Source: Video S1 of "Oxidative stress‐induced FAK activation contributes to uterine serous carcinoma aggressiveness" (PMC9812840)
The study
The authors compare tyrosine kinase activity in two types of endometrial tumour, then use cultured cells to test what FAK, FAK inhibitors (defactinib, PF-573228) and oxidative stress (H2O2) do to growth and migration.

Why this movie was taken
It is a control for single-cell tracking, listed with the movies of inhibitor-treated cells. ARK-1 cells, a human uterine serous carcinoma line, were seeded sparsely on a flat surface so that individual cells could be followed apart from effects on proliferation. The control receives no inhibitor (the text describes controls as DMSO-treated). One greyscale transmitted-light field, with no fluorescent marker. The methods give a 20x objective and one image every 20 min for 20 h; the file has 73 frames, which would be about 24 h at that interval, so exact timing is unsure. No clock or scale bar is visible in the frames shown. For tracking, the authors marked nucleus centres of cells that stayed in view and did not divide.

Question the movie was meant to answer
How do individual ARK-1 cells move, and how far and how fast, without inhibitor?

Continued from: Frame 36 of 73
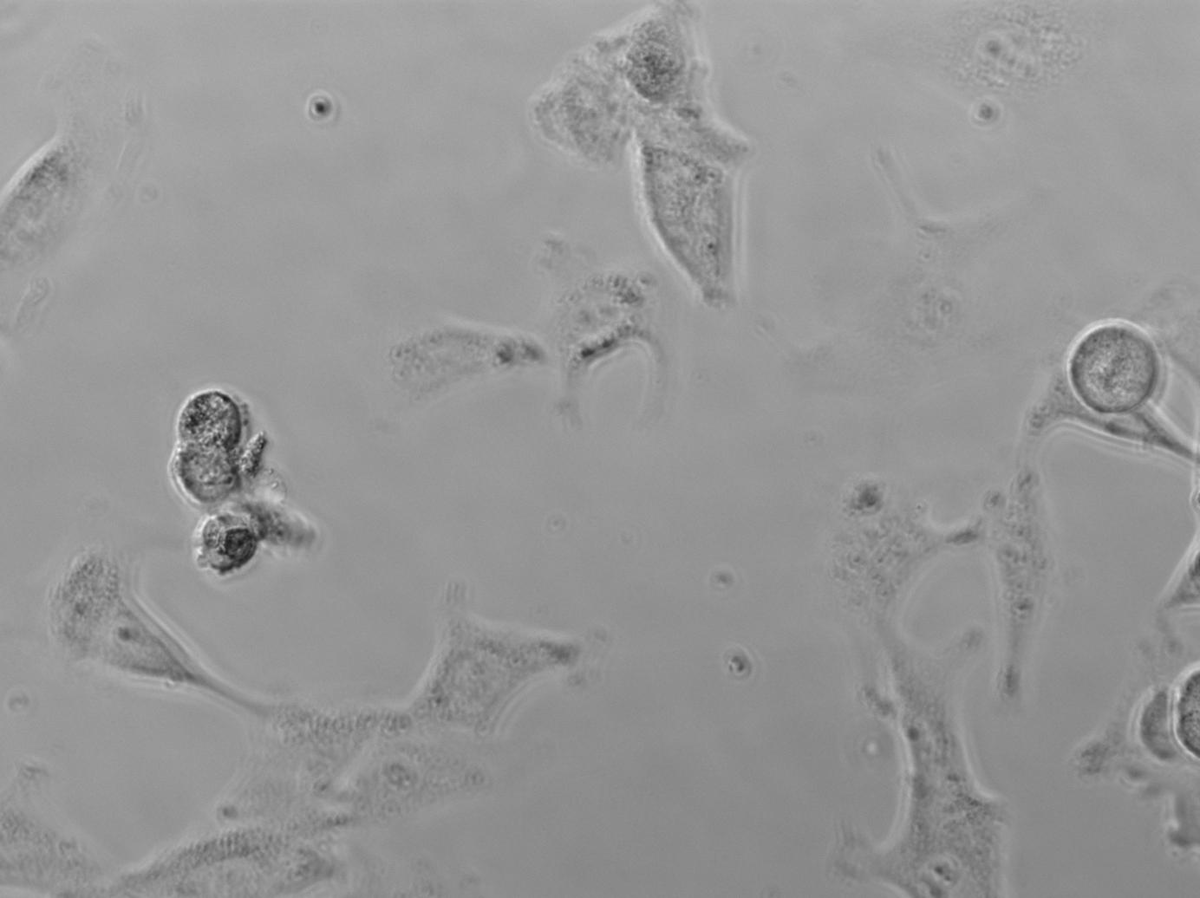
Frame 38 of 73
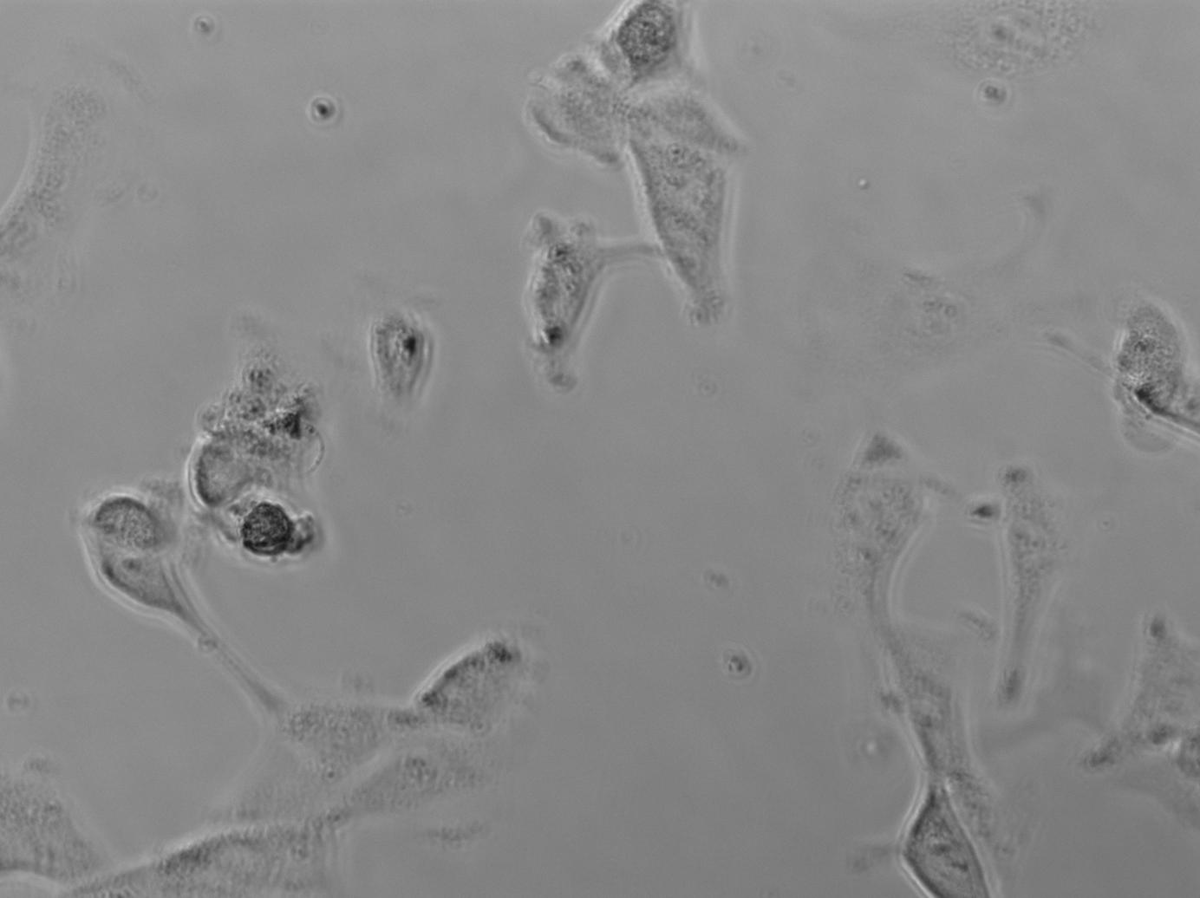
The central daughters have now clearly come apart, each pulling its last shared end into its own body. Once free, the left daughter shortens sharply, as a tail under tension would. The right daughter gives up its two-tailed arch, turns upright and reaches a thin process to the top cluster, so it meets a new neighbour soon after losing its sister.

Elsewhere contraction dominates. The left pair's granular cell rounds up while their shared tail to the lower group stays taut, and the lower group's most active cell withdraws its ruffled processes into a dome. The sphere near the right edge flattens into an irregular body with no clear sisters, so failed mitosis and hidden division both remain possible.

One body in the coarse clump flattens and a granular, irregular margin spreads from it, supporting living cells among the debris. The faint upper-right cell swaps its long process to the other side while its nucleus barely moves.

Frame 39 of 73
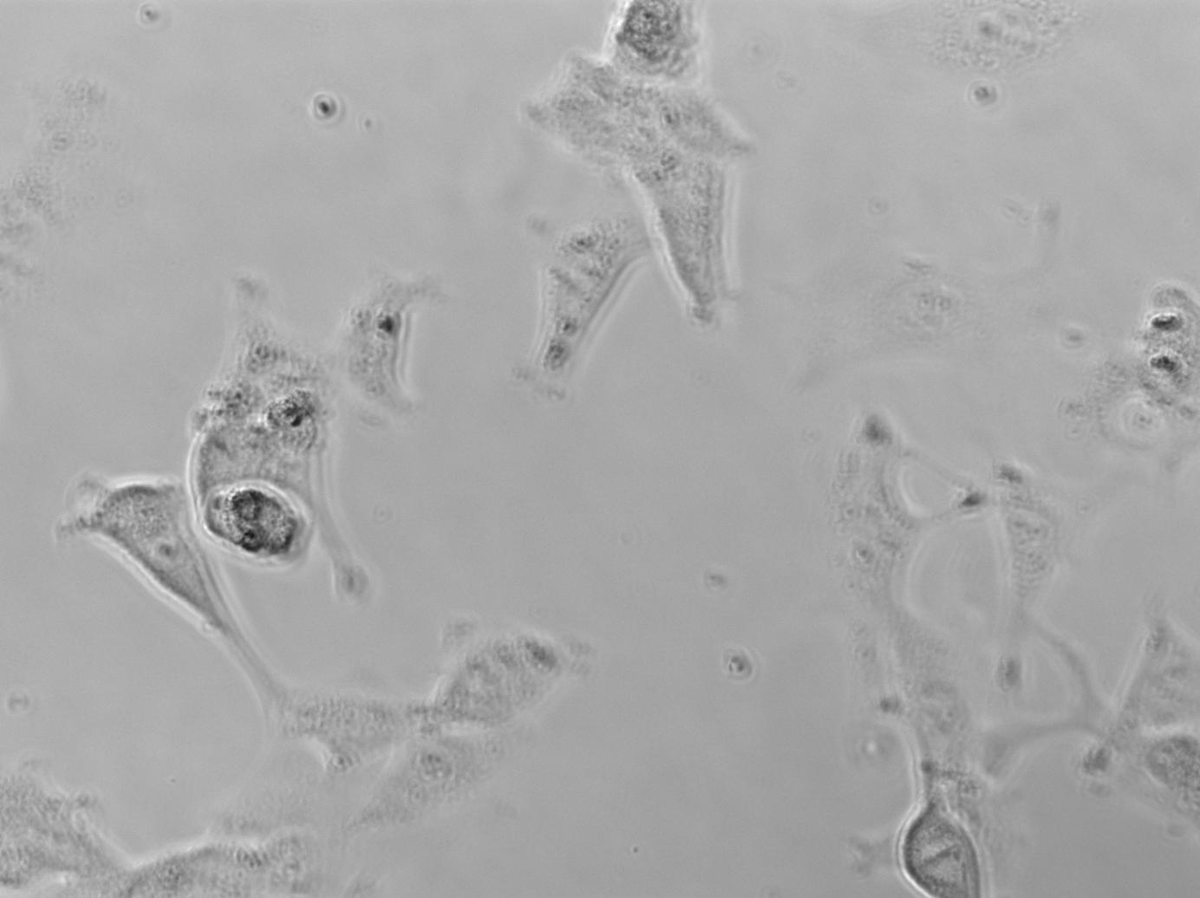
Respreading replaces the contraction of the last interval, and the coarse clump gives the strongest evidence. A granular cell there now lies flat, with one process reaching upward and a long, knob-tipped one toward the lower group, so at least one cell in the clump is alive and adherent. The dark body beside it becomes a larger, smooth oval with two dark areas, cupped by that cell's curved edge. It could be a rounded cell, a fresh pair or an engulfed corpse.

The left daughter recovers from its recoil, spreading a granular lamella away from its former sister behind a smooth, bowed edge, as a newly polarised cell would. The left pair's rounded cell is no longer distinct, probably flattened into or beneath its neighbour, which carries a ruffled corner opposite its taut tail. At the lower right, arched processes now link neighbouring cells.

The irregular body near the right edge breaks into small, dense, rounded bodies: division or death. Focus and lighting shift again, so this step is unsafe for speed.

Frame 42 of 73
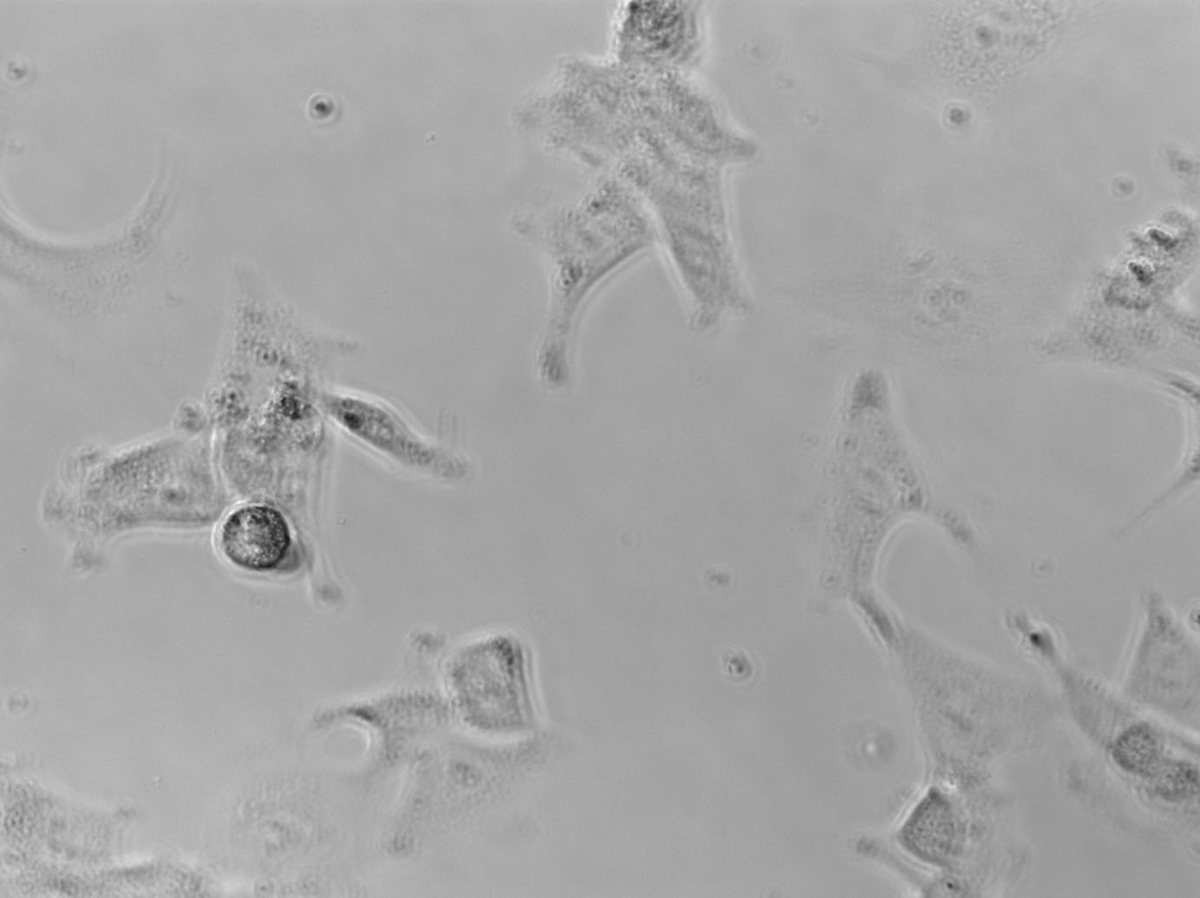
Released tension drives the fastest changes here. The left pair's taut tail lets go of the lower group and collapses within one interval, leaving a blunt, swollen rear with the nucleolus pushed toward it. The cell then respreads broadly against the granular cell, so recoil ends in renewed adhesion. At the lower right, one arched cell drops its links to its neighbours, shrinks to a crescent and probably slides to join the right-edge cell, an unusually quick relocation.

The oval cell at the bottom right, crossed by a line suggesting a metaphase plate, cleaves by the next frame, and its daughters are already angular and flattening.

The dark oval beside the clump becomes a single sphere that has not yet cleaved, making a fresh pair unlikely; mitosis in progress, arrest, death or simple detachment all remain possible. The left daughter loses its new polarity, narrowing into a spindle once it touches the clump's granular cell. At the right edge, dense bodies persist on a spreading, arched cell, so death of everything there is unlikely.

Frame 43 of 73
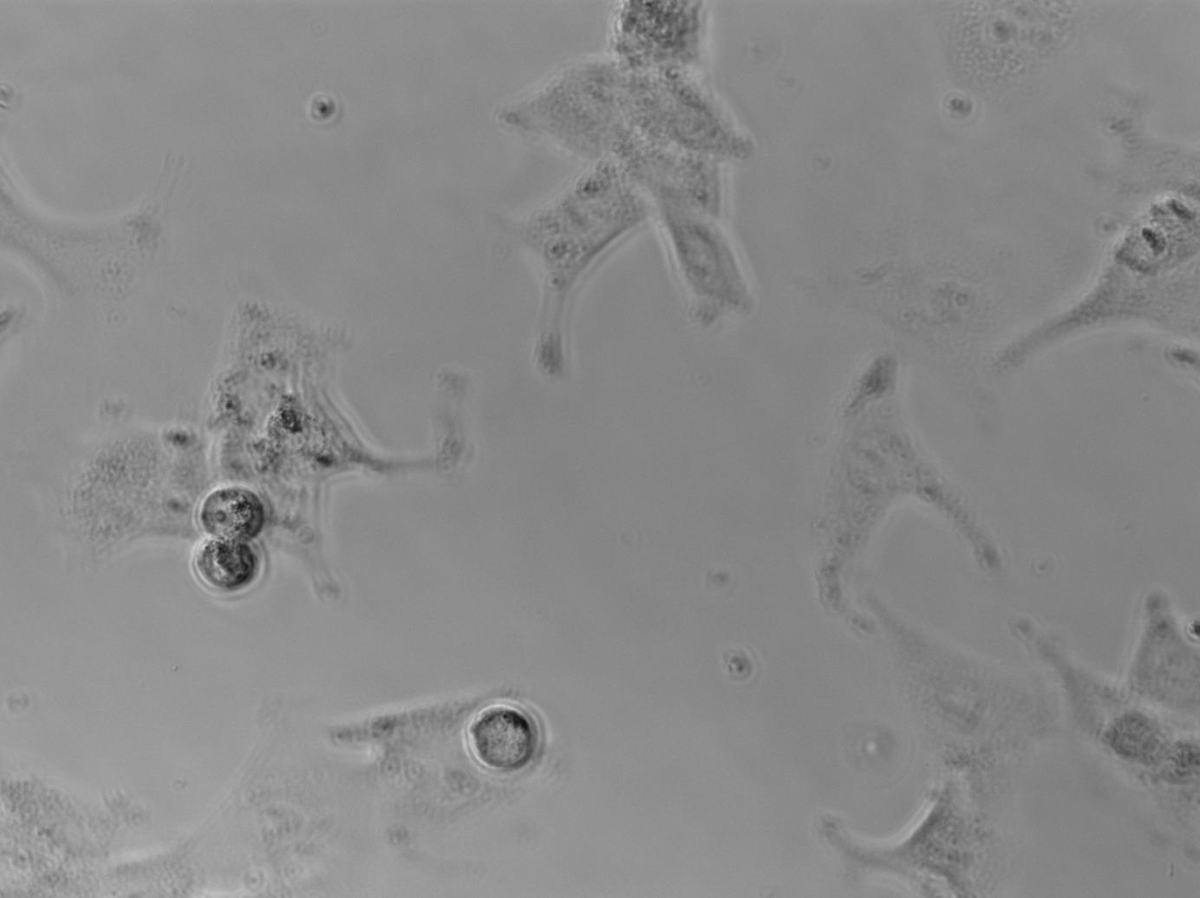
Division returns: the sphere beside the clump gives way to two touching spheres, each smaller than the original, as expected when one cell's volume is shared between daughters. It was therefore probably a slow mitosis, and death or simple detachment is now less likely. In the lower group, the angular, compact cell has rounded into a smooth sphere over its flat neighbours, probably entering mitosis, though no metaphase plate shows.

The left daughter no longer has a spindle-shaped body. A thin process now runs from the clump's granular cell to a broadened foot where the spindle's tip had been, so its body has probably drawn into or over that cell while the far adhesion held.

The tall, arched cell to the right lengthens its side process as its lower tail swings away from the cell below. At the right edge, the cell carrying dense bodies spreads a long process, supporting its survival. Lighting changes again, so speeds remain unsafe.

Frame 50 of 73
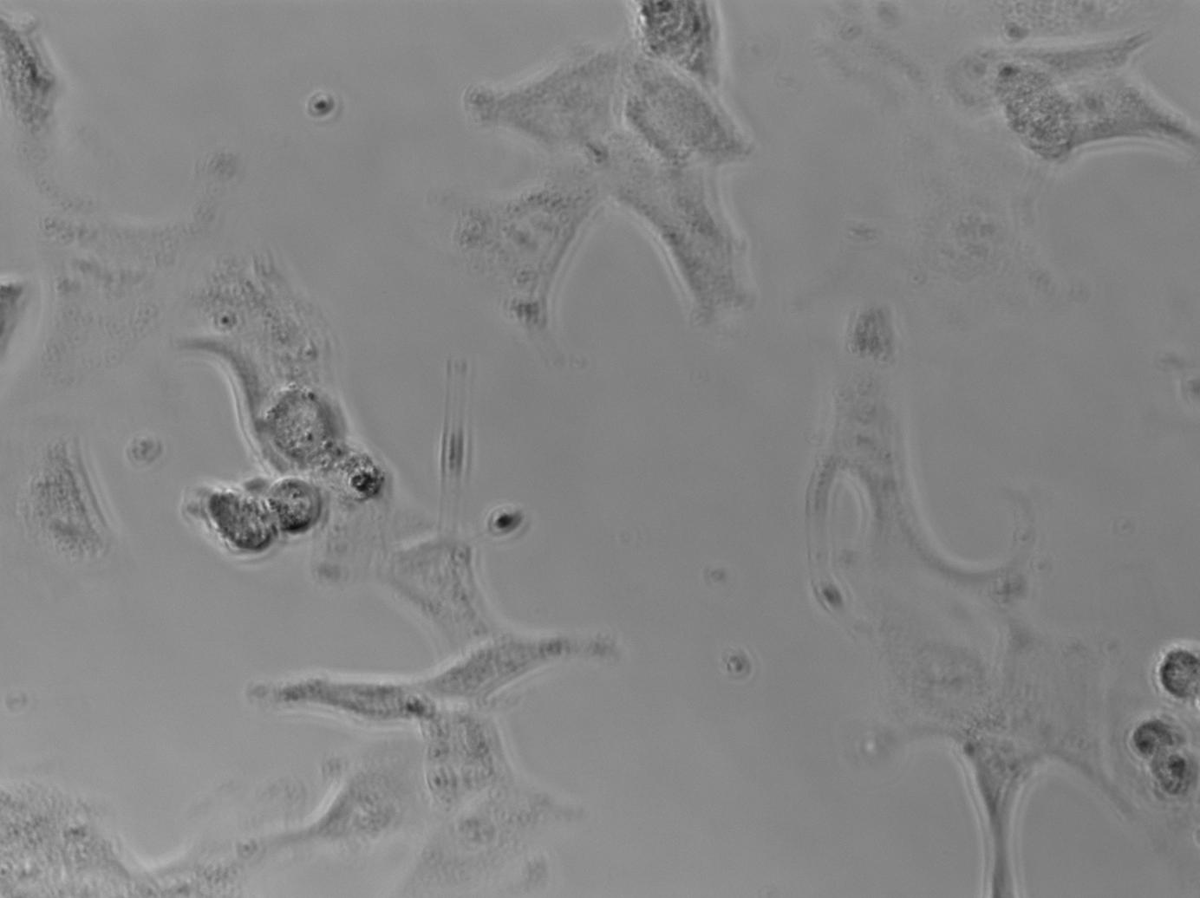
Mitotic exit is quick in the lower group: the sphere cleaves within one interval, and by the fourth the daughters have flattened, then pull into opposed spindles still meeting near a dark spot, possibly a midbody remnant. At the right edge, rounded cells become two touching pairs, consistent with two nearly simultaneous divisions.

The pair beside the clump stays spherical for about six intervals, then one member turns lobed. That delay weakens my reading of ordinary daughters; poor access to substrate, arrest or early death could explain it.

Migration resumes where a cell, probably the left daughter, emerges from the clump, broadening along the anchored process and crawling toward the lower group until it touches a new daughter. It leaves a long, straight retraction fibre and sheds a dark fragment from its side tip. A clump cell behind it rounds up.

The upper-right cell with dense bodies drops its long process and moves up against the faint cell, while the left pair separates.

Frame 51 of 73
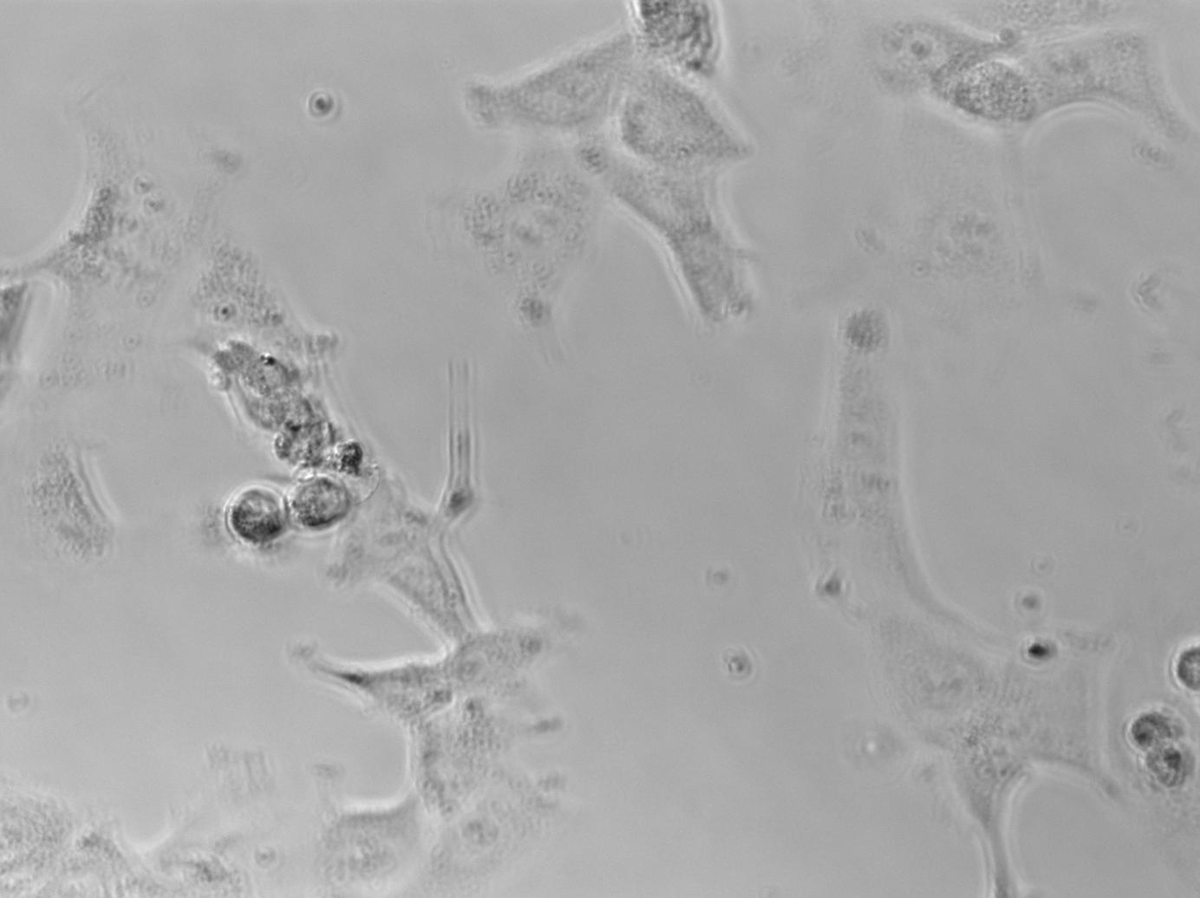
Contraction and renewed contact outweigh outward travel across this step. The lower daughters give up their opposed spindle shape: the left one draws its tip inward and thickens toward its sister, while the other shortens its far process, so they were probably still weakly anchored at their ends. The cell from the clump, probably the left daughter, now bridges the clump and these daughters. Its retraction fibre stays fixed at the far end but kinks near the body, where a dark bead now sits, perhaps residual cytoplasm being drawn back.

The lobed member of the spherical pair is smooth again, so its lobing was reversible blebbing and my hint of early death weakens; delayed respreading or arrest remains possible. The rounded clump cell gives way to a row of granular bodies, too overlapped to tell division from death.

At the right, the tall cell closes its side loop and withdraws its other arm, becoming a column. Lighting and focus jump again, so this interval may be longer and is unsafe for speed.

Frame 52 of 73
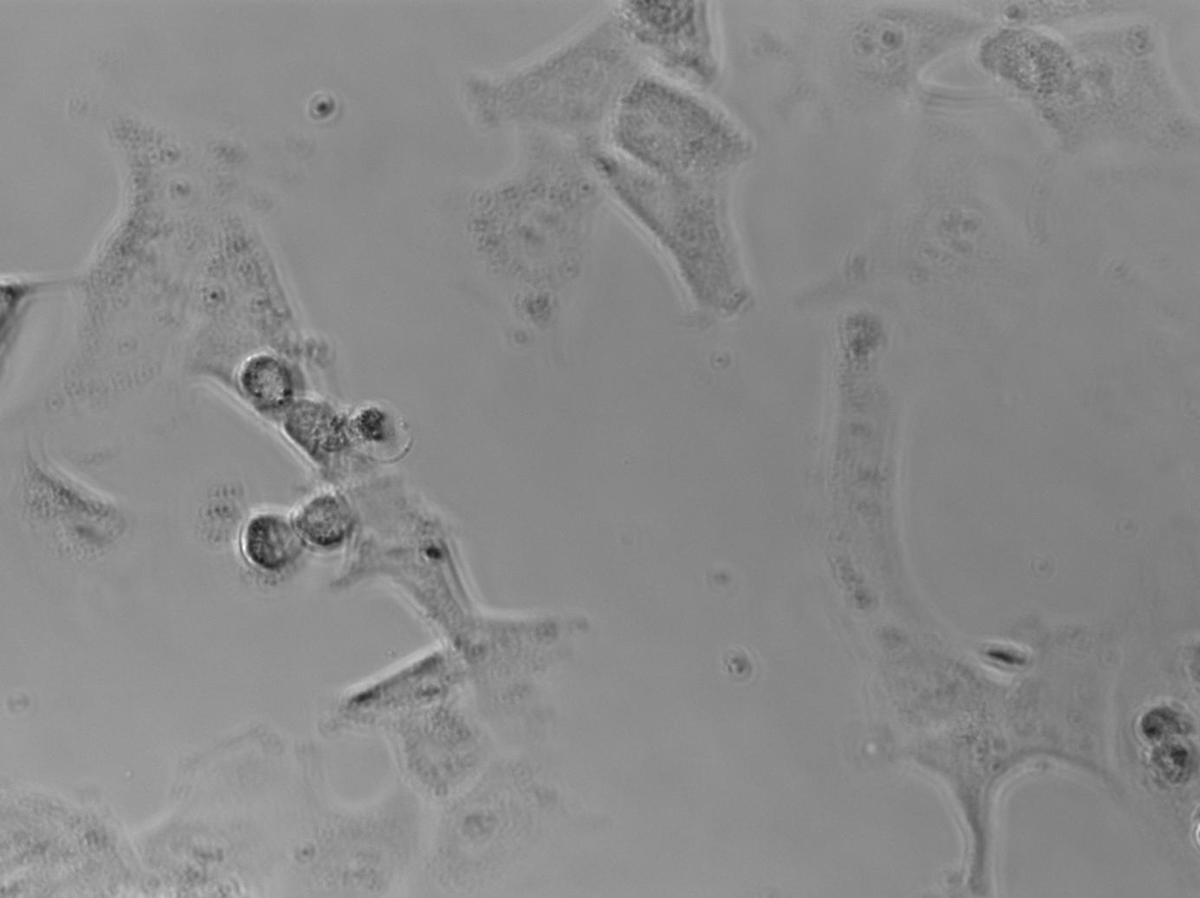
Adhesion release and recoil lead this step. The crawling cell from the clump, probably the left daughter, lets go of its long retraction fibre, which vanishes while the dark bead from its base now lies over the cell body, supporting the idea of residual cytoplasm being drawn back. The cell still bridges the clump and the lower daughters. Of those, the left one pulls in its drawn-out tip and shows a straight, ridged edge, as expected under tension, whereas the right one extends a thin arm toward open substrate.

In the clump, the row of granular bodies resolves into a smooth sphere, a granular body and a thin-walled balloon around a dark mass, the last swung away from the spherical pair. The balloon is probably the same dead fragment the clump has carried from the start rather than a newly dying cell; the sphere could be mitotic or merely detached. The pair stays unspread.

At the upper right, the compact cell pulls away from the faint cell's side, opening a gap spanned by taut fibres. A broad, faint lamella spreads from the lower-left group.

